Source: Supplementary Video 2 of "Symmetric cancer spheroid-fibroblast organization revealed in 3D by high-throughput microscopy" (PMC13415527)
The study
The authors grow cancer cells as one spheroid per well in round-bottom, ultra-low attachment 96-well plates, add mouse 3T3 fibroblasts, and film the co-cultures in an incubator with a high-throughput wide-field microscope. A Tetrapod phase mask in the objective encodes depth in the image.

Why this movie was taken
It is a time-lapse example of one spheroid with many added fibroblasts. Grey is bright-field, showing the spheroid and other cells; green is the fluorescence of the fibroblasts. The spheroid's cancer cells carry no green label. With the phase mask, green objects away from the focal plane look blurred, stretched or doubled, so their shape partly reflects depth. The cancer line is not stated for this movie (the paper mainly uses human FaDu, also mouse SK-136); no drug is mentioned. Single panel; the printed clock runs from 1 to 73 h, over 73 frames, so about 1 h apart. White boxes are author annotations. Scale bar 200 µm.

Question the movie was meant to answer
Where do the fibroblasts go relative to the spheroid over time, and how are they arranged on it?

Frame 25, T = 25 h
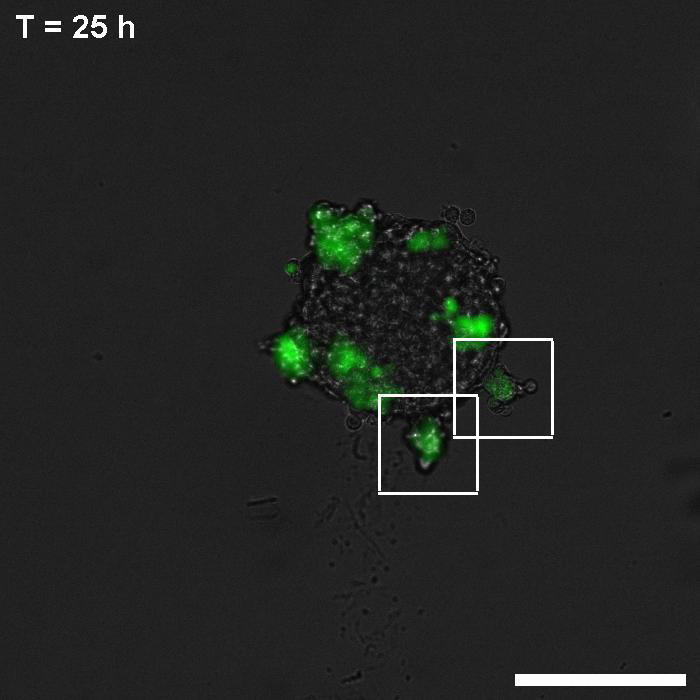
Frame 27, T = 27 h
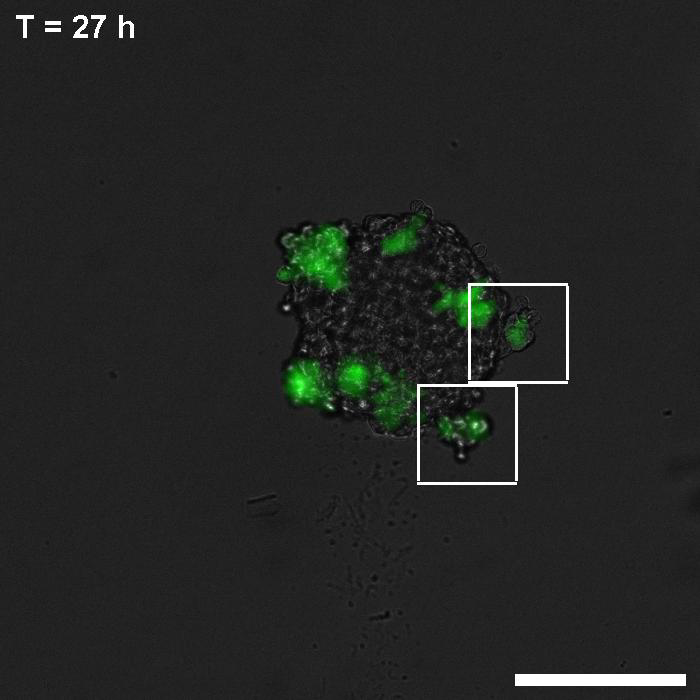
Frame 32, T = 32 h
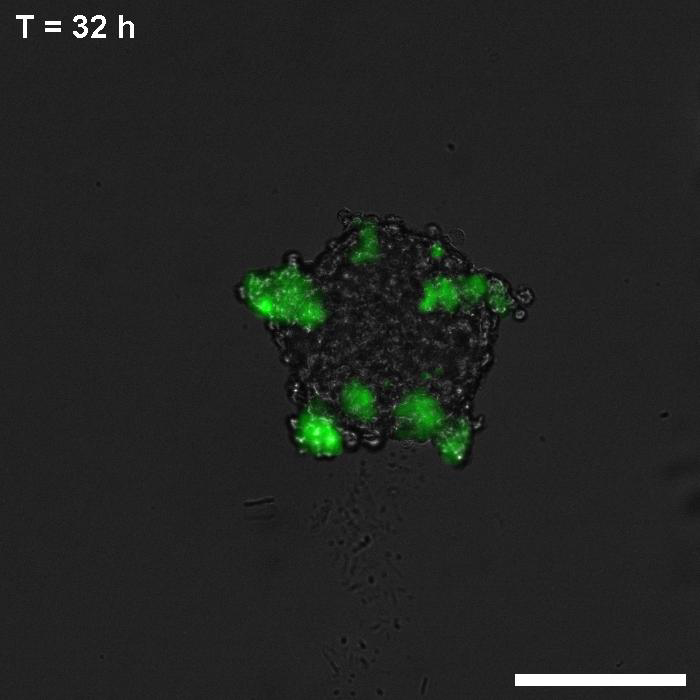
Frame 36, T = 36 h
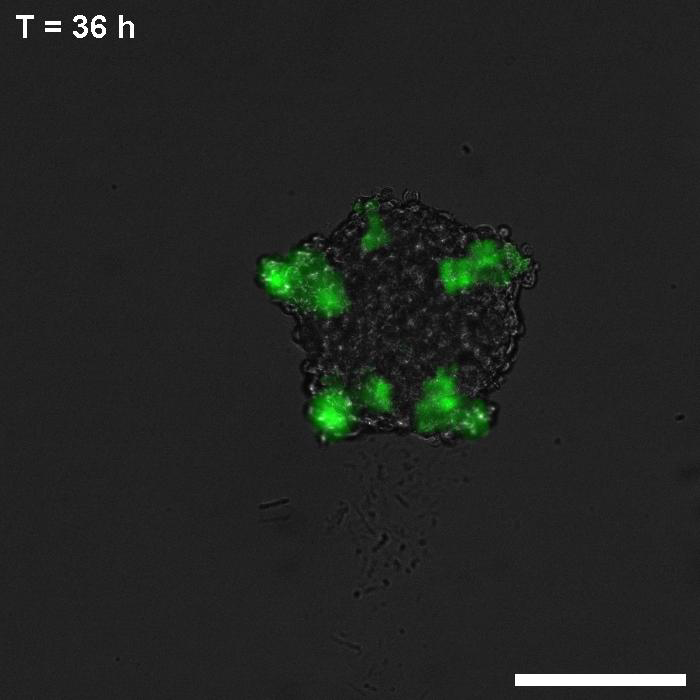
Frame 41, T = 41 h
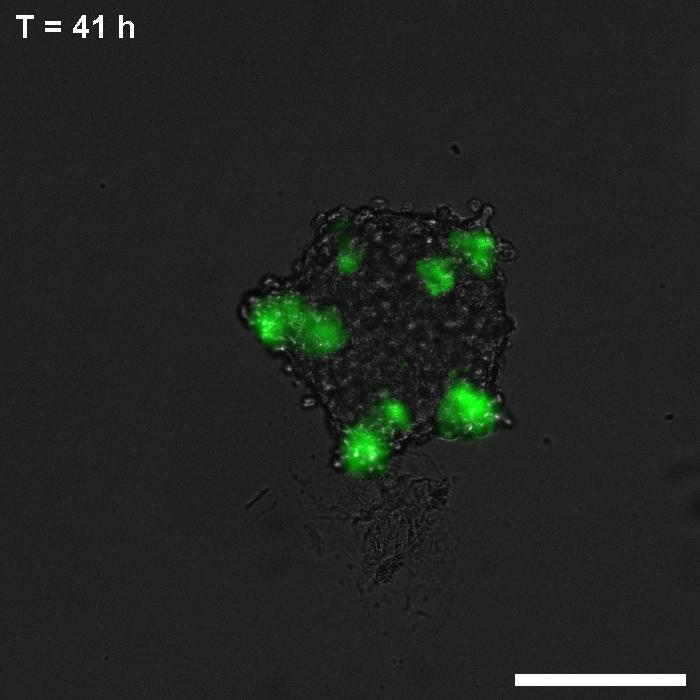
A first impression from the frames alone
A few fibroblast patches appear to set a pentagonal tumour outline, which later rounds while the patches are still bright. Seen: the outline is angular, with fibroblast patches at most corners and straight or concave flanks between them. This is clearest at about 22-41 h, and the outline rounds from about 52 h. Known: fibroblasts generate strong actomyosin tension. Inference: discrete patches may act as contractile anchors that deform the whole cancer-cell mass. Because rounding starts before most patches fade, the tension may be overcome by tumour growth or surface tension rather than lost with the cells. Cancer-cell compaction or tilt could also give straight flanks.

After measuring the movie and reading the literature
Fibroblast clumps mark corners of tumour ball
In one filmed tumour spheroid with many added fibroblasts, five fibroblast clumps marked the corners of an angular outline for about 18 hours, and the corners then softened while most clumps were still bright; what causes the shape, or its loss, was not tested.

What is untested comes first: this is one spheroid in one plane, with no measurement of force, adhesion or myosin. Why the outline is angular, and why it rounds, cannot be decided from the movie.

What is seen is clear. Added fibroblasts gather into clumps on a tumour spheroid. From 32 to 50 h five clumps are present in 19 of 19 frames, and outline corners lie at clumps more closely than rotated controls in 19 of 19 frames; exactly five corners are found in 14 of 19. Mean flank curvature falls below the lowest value of the round, few-fibroblast spheroid in 16 of 19 frames, and below a simulated disc with bumps in all 19. The flank measure has a limit: it is also low at 16-24 h, when bright-field shows a rounder body with clumps outside, and in most frames after 58 h. It cannot by itself prove that the cancer mass is deformed; the straight bright-field edges at 32-48 h are the additional evidence.

The corners then soften. Outline variation falls from 0.107 at 37-42 h to 0.059 at 51-57 h and 0.041 after 64 h. Total green peaks at 52 h and is still 89% at 58 h, so rounding precedes overall fading. Corners are lost, but flanks do not become clearly convex.

The leading account is ordinary tissue merging followed by growth: clumps attach, embed, and are surrounded. Green stays about 101-119 px from the centre while the radius grows from 125 to 180 px. One test went against this as the trigger: embedding depth hardly changes from 40 to 52 h and does not predict outline variation over 32-58 h. I give it about 50%. Contractile anchoring gets about 25%; fibroblasts can deform cancer clusters through actomyosin in a different geometry, but corner sharpness here does not follow patch brightness, itself a weak proxy.

The paper partly contains this. Three of four day-2 bright-field stills and the 16 h panel of Fig. 5c show angular or lobed outlines. The text describes flower-like cluster arrangements and spacing; I found no analysis of outline deformation or later rounding. All six main figures were opened. What remains new is the time course in one spheroid: corners at clumps for about 18 h, then loss before the clumps fade. That is a modest new case of fibroblasts shaping a tissue with which they merge. Measuring corners in the authors' other bright-field time-lapses, and adding blebbistatin at 32-50 h, would separate surface tension, contractility and simple protrusion.

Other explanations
A. Contractile anchoring by fibroblasts, later overcome by growth or surface tension (first reader). For: flanks flatter than bumps on a disc would give; CAF rings deform cancer clusters elsewhere. Against: nothing here measures force; corner sharpness does not follow brightness of patches (58-63 h: left patch green 285, curvature -0.35; top-right 144, curvature 3.2), though brightness is a poor proxy for contractility. About 25%; not separable from the best explanation.
B. Protruding clumps on an undeformed sphere. For: fits 20-24 h by eye; low flank curvature there shows that my metric can be low without a straight-sided cancer body. Against: straight bright-field edges at 32-48 h. About 12%.
C. Intrinsic faceting, tilt, flattening or focus. For: late flanks remain flat; day-4 FaDu spheroids in Fig. S2 have slightly flat sides. Against: corners track patches 19/19 frames; few-fibroblast spheroid round. About 8%.
D. Fibroblast death or phototoxicity causes rounding. For: known phototoxicity and bleaching, late fading. Against: rounding starts while total green rises. About 5%.

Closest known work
PMC13415527 (source, opened): same system; stills show angular outlines with clusters. Left as new: frame-by-frame corner-patch match and loss of corners before fading.
PMC10618488 (opened, passages): nearest mechanism; CAF actomyosin rings deform and bud cancer clusters, relaxed by blebbistatin. Differs: continuous ring on a substrate, not discrete clumps on a free spheroid.
PMC10869726 (opened, passages): unconfined NIH3T3 and HT29 stay side by side; fibroblast spheroid surface tension about three times that of cancer spheroids. Supports plausibility of the tissue-merging account; no polygon in passages read.
PMC13684131 (opened, passages): CAFs added to preformed spheroids give shells, cores or mixtures, governed by surface tension and cell identity; no angular phase in passages read.
PMC10805323 (opened, passages): fibroblast contractility drives epithelial budding with negative curvature at contacts, the opposite sign to these convex corners.
PMC6832590 (abstract only): FaDu with MeWo heterospheroids; outline not assessed.

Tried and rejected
Masks leaking into debris (frame 41) and boxes (25-31): corrected or excluded. First Movie 1 control too loose and noisy (SD 1.58): redone. Flanks becoming convex on rounding: not supported. Embedding depth predicting rounding within 32-58 h: not supported (rho -0.28, p 0.15). Corner loss following fading of individual patches: not supported. Flank straightness as a specific pentagon marker: not supported, since it is also low before and after. Cannot be run here: blebbistatin, flank ablation, phospho-myosin, cancer-cell label, more spheroids; drug and 96-well supplementary panels show green only.

